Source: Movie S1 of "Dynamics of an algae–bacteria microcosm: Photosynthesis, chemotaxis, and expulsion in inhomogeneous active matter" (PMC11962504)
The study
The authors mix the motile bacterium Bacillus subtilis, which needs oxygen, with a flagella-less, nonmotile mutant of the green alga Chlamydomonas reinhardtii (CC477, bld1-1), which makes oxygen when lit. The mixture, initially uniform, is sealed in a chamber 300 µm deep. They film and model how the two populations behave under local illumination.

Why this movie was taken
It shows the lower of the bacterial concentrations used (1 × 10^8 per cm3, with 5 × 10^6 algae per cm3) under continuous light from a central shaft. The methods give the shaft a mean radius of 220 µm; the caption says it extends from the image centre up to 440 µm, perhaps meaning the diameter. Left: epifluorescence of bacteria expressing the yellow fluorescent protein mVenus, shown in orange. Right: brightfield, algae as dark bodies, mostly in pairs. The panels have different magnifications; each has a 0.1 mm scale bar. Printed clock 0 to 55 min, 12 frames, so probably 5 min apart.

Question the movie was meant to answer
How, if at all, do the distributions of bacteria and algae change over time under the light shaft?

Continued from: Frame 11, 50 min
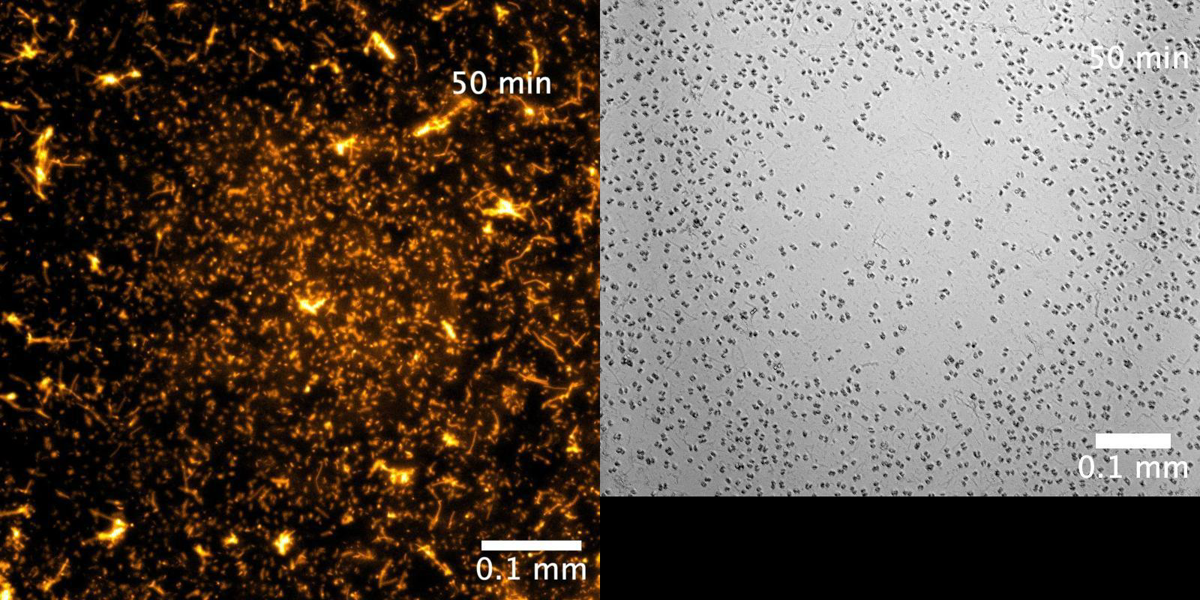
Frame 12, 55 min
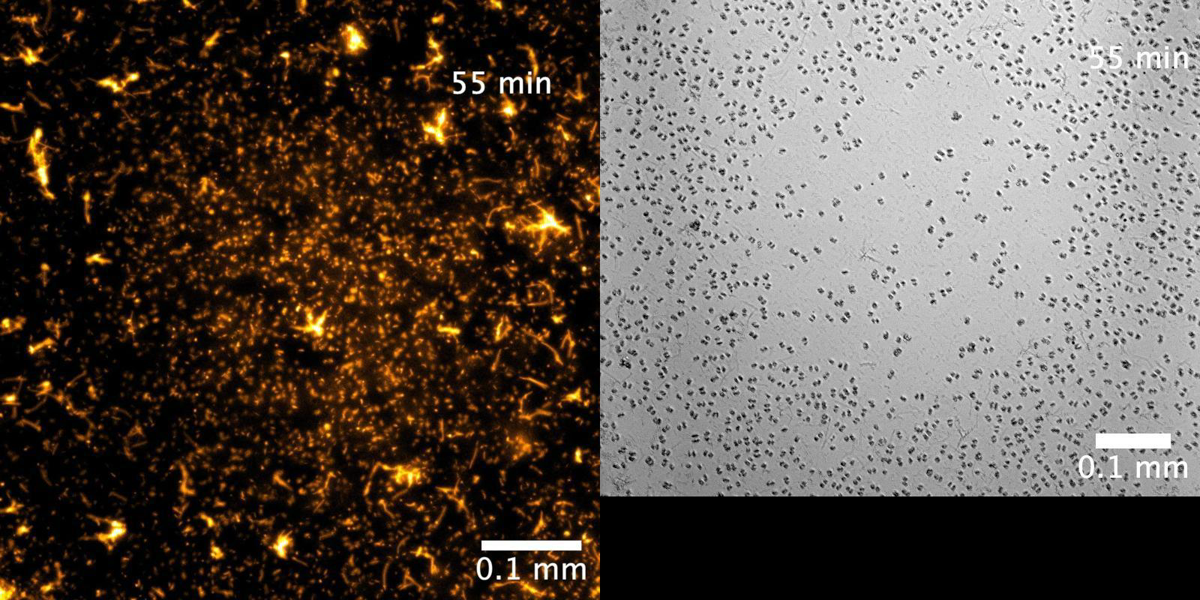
The bacterial crowd in focus has nearly stopped dispersing: short mVenus-labelled rods in the lit region are about as numerous as five minutes ago and roughly twice as dense as on the dark, chain-rich flanks. The haze from cells at other depths has fallen again, so bacteria may still be leaving above and below this plane, although focus or bleaching could contribute. Remaining lit algae probably maintain a shallow oxygen peak that still holds motile single cells.

The algae keep their sparse zone, now 400–440 µm across and perhaps slightly emptier toward one upper flank, inside a collar about 45% denser than at the start; scattered pairs persist. One clump at the patch edge appears to have moved about 45 µm outward, while the central one shifted about 20 µm and others mostly turned, so local stirring continues without a shared flow.

Over 55 minutes, bacteria gathered first, algae were then displaced into the surrounding collar, and the crowd loosened without the algae returning. That order fits a self-limiting loop, in which bacteria attracted by algal oxygen displace its producers, although neither oxygen nor the pushing itself is visible here.

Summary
Lit *Chlamydomonas* release oxygen that *Bacillus subtilis* respires, so the light shaft probably becomes an oxygen peak that attracts swimming bacteria. From a near-uniform mixture at 0 min, mVenus-labelled bacteria brightened generally and crowded slightly by 5 min, formed a central patch by 10 min and filled a rounder one, about 400 µm across, by 15 min. Growth is too slow to explain this; aerotaxis is the likely cause, since *B. subtilis* swims toward the highest oxygen available (PMC5516866).

The algae lack flagella, yet they began thinning in the light at about 15 min. Within 200 µm of the centre, nearly 30% had gone by 20 min and more than half by 55 min, leaving a sparse zone 400–440 µm across. The missing algae were not simply lost from focus: the collar just outside became about 45% denser while the total in view hardly changed. Crowded bacteria probably pushed or stirred them outward. The bacterial patch loosened from 25 min, paused around 40 min and ended as single rods still about twice as dense as on the flanks, while the algae did not return. This order fits a self-limiting loop in which bacteria displace their oxygen source. Oxygen and swimming were not visible, and focus changes or bleaching may exaggerate the dimming.

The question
Both distributions change, in sequence. Bacteria gather in the light and then largely disperse; algae move from the lit region into a surrounding collar and stay there. The movie answers this clearly for the overall pattern: compare 0 with 15 min for bacterial gathering, 15 with 30 and 55 min for dispersal, and 0 with 20, 30 and 55 min for algal depletion. The algae were even across the lit region until 10 min, so the onset lies between 10 and 15 min. The depletion is incomplete, since scattered pairs remain.

The movie answers the cause only partly. Timing supports oxygen attraction and bacterial displacement of algae, but there is no oxygen measurement, bacteria-free control or unlit control here.

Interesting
1. Short rods fill the lit patch while long chains dominate its surroundings (15–55 min), although chains lay throughout the field at 0–5 min. Chained cells are typically sessile (PMC13277317), so light could sort cell types, or the same stirring that moves algae could move chains out. I am fairly confident of the pattern, less of the cause. Test: track both forms with a flagellar reporter, and repeat with a nonmotile mutant.

2. Bright bacterial clumps enlarge, mostly at and outside the patch edge: one more than doubled between 15 and 20 min, and the largest reach about 1,000 µm² by 45 min. Low oxygen may promote aggregation. In the companion Movie S2, with five times more bacteria, cells outside the light are already clustered at 5 min while those inside stay dispersed, which fits. Confidence is high that clumps grow, low on why. Test: measure clump sizes in depth-resolved stacks at controlled oxygen, with a matrix reporter and matrix mutants.

3. Some algal pairs stay in the depleted zone and barely move over five minutes, including between 40 and 55 min. They may adhere to the chamber wall, or pushing may weaken as bacteria leave. Confidence is high that pairs persist, low on why. Test: track pairs in depth with nonstick coatings and passive beads, then add fresh motile bacteria.

